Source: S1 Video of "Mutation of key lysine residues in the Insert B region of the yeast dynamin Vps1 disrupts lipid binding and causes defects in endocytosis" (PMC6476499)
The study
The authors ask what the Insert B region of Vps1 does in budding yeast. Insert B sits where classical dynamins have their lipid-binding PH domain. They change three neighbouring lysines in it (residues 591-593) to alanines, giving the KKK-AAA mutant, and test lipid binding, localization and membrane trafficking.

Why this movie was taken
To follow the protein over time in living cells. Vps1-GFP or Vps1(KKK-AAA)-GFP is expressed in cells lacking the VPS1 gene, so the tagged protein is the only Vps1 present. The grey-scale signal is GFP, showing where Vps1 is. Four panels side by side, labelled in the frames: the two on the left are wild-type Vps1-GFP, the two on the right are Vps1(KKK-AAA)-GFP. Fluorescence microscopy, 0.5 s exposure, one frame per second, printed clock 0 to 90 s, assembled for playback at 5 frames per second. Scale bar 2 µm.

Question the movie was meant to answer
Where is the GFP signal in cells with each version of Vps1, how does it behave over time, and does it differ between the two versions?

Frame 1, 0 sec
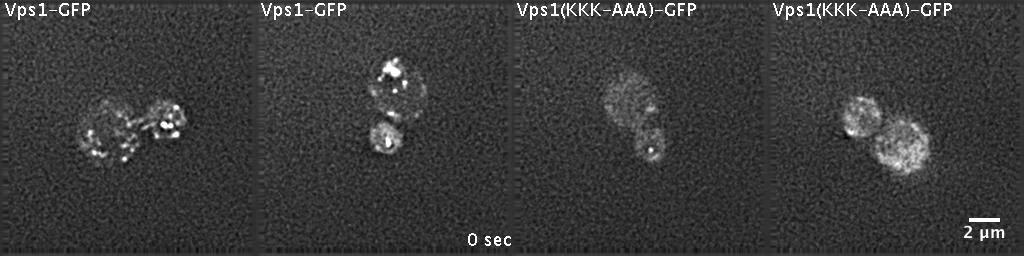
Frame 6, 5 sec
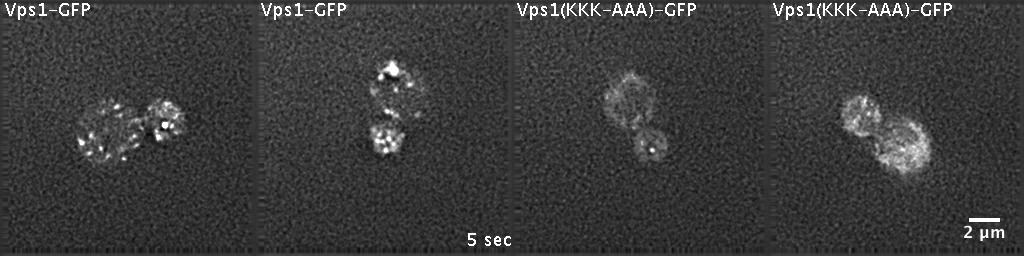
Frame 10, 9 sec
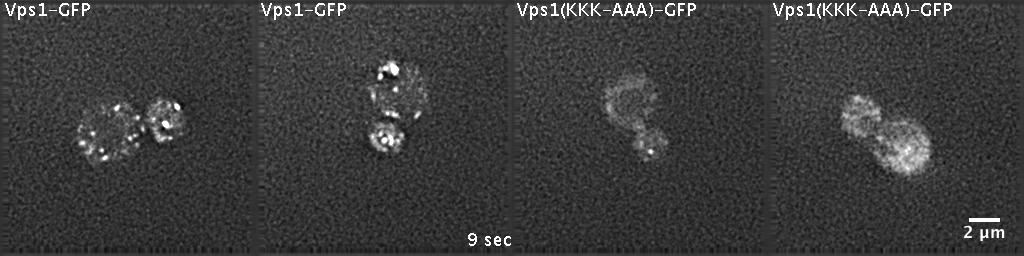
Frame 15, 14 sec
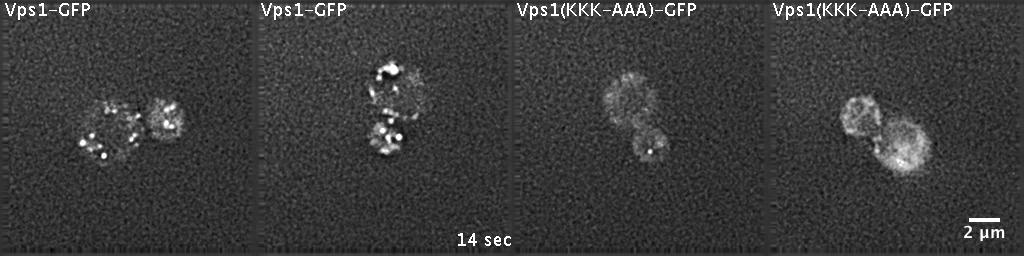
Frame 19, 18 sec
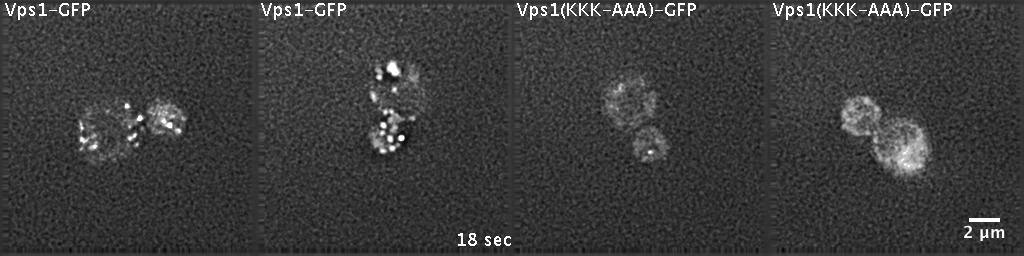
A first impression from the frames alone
One mutant Vps1 punctum lasts the whole movie while the rest of the mutant protein is diffuse. Frames: a single compact spot stays at nearly the same place in this bud for 90 s with little change in brightness, while nearly every other mutant speck lasts one to a few seconds. The dimmer of the two mutant cells carries it, and the brighter fourth pair has no equivalent. Inference: if the panels share a display scale, simple concentration-driven aggregation is less likely, and the body may be a specific site that recruits Vps1 without the three lysines, through self-assembly, a partner protein or the rest of Insert B. Alternatives are an aggregate, a bud-inherited inclusion or autofluorescence.

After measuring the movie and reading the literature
One lasting dot of membrane-binding-deficient yeast dynamin
In one of the two yeast cell pairs carrying a membrane-binding mutant of the dynamin Vps1, a single bright dot in the bud lasts all 90 seconds; normal Vps1 cells in the same movie also have sites that stay bright, so the dot may be a leftover of normal behaviour, but a clump of protein is not excluded.

The cause of this dot cannot be tested here: there is no organelle marker, exchange test or untagged control. What is seen is one lasting dot, in one bud, in 1 of 2 mutant pairs.

Vps1 is the yeast dynamin working at endosomes, the cell surface and peroxisomes. Its mutant lacks three membrane-binding lysines and is mostly diffuse. The dot was tracked in all 91 frames and was the brightest thing in its bud in 90. The next longest track in that pair lasted 5 s. In the other mutant pair the longest was 16 s; a looser threshold gave three of 30-32 s, barely above shuffled frames. Artificial dots of equal brightness placed there were followed for 91 s, so the absence is real at that brightness; a weaker one could be lost.

Two parts of the first description are loose. The dot wanders about half a micron, and its steadiness is partly display clipping, in 88 of 91 frames.

Lasting bright sites are not confined to the mutant. At least 5 and 6 sites in the two normal pairs stay bright in 90% of frames, though this does not prove one body at each. Long normal tracks alone are poorer evidence, because shuffled frames give some too.

A fixed dim region lies beside the dot, about 25 units against 39-43 at mirror positions. I infer a small vacuole. The paper's Fig 4B shows a mutant dot between vacuoles in another bud and its text reports vacuole-side mutant puncta. I therefore favour residual recruitment to a late-endosome-like site, about 50%. Partner binding by Mvp1 would allow it, and the paper's own Fig 2D shows the mutant binding the endosomal lipid PI(3)P more than wild type.

Evidence against is substantial. A later study deleting the same lysines found weaker PI(3)P binding and completely diffuse protein. In Fig 2D about a fifth of the mutant pellets without lipid, and GFP-tagged Vps1 is not fully functional. A protein clump stays at about 30%. The first reader's argument that a dim cell disfavours clumping is weak.

The source paper very probably plots this dot: its Fig 3B mutant cell matches frame 1, with the profile peak at the same position. It stands there as a representative punctum, while the text calls puncta dynamic. That this example is atypically lasting is the useful caution. The rest is a single-cell instance of a known kind.

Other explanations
1. Aggregate or tag-driven inclusion, about 30%. For: single, compact, in 1 of 2 pairs; GFP-tagged Vps1 is not fully functional and its lifetime may be altered; the small-tag deletion shows no spots; in Fig 2D about 20% of mutant protein pellets without liposomes against about 0 for wild type, though Fig 2B and 2C no-liposome pellets do not differ clearly. Against: persistently bright sites in wild type. The dimmer cell carrying it is weak evidence, since an aggregate depletes the haze. Not tested: Hsp104, FRAP.
2. Intravacuolar body, about 10%. For: lies in or beside a fixed hollow. Against: moves no faster than wild-type spots by the same estimator: step rms 0.99 px against 0.86-1.87, MSD at 20 s 0.037 against 0.010-0.041 um2. That comparison is weak, since the target sits near the upper end in MSD. One plane cannot separate lumen from membrane.
3. Autofluorescence or debris, about 5%. Brightness similar to wild-type GFP spots; no untagged control.
4. Peroxisome or autophagy site, about 5%. Vps1 acts there, but wild-type Vps1-GFP did not convincingly mark peroxisomes; the mutant rescues peroxisome fission (Fig 5E).
5. Movie artefact, <1%: it moves independently of the pair; frames are not repeated.

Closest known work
PMC6476499 (source, opened) is nearest: reports vacuole-side puncta of this mutant from stills. Left as new: that one such mutant punctum lasts 90 s, in one cell.
PMC13534707 (opened; its Fig 5A and Movie EV14 not seen): deletes the same lysines; protein completely diffuse, phosphoinositide binding reduced. Differs: deletion not alanine, ALFA tag with nanobody not GFP, and it conflicts with the present spot. Also K42A: a few abnormally large stable clusters, a known persistent mutant body.
PMC8504969 (opened in passages): Mvp1 oligomers recruit Vps1; punctate Vps1 needs retromer, Snx4 and Mvp1. No lysine mutant in the passages read.
PMC4760221 (opened in passages): S599 mutants stay with Abp1 10-14 s against 6-8 s; warns about GFP-tagged Vps1.
PMC10112978 (opened in passages): Pex27 recruits K42A Vps1-GFP to peroxisomes.
PMC5349089, PMC4386032 (opened in passages): other Vps1 mutants; no lasting punctum in the passages read.

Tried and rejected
Narrow dark ring as proof of a position inside a vacuole: rejected, a wild-type spot has a similar dip.
Constant brightness as proof of no exchange: rejected, clipped in 88/91 frames.
Wild-type track length as the proof of wild-type persistence: weakened, shuffled frames also give long tracks; replaced by bright-site occupancy.
Shuffling as a clean null: rejected, a truly static spot survives shuffling.
Dim cell as evidence against aggregation: weak with two pairs.
Ring control in P3: probably contains the target itself, set aside.
Bud-centroid-relative motion: not relied on, thresholded bud area fell from 909 to 716 px.
Earlier 0.87 px step against wild type: replaced, different estimator.

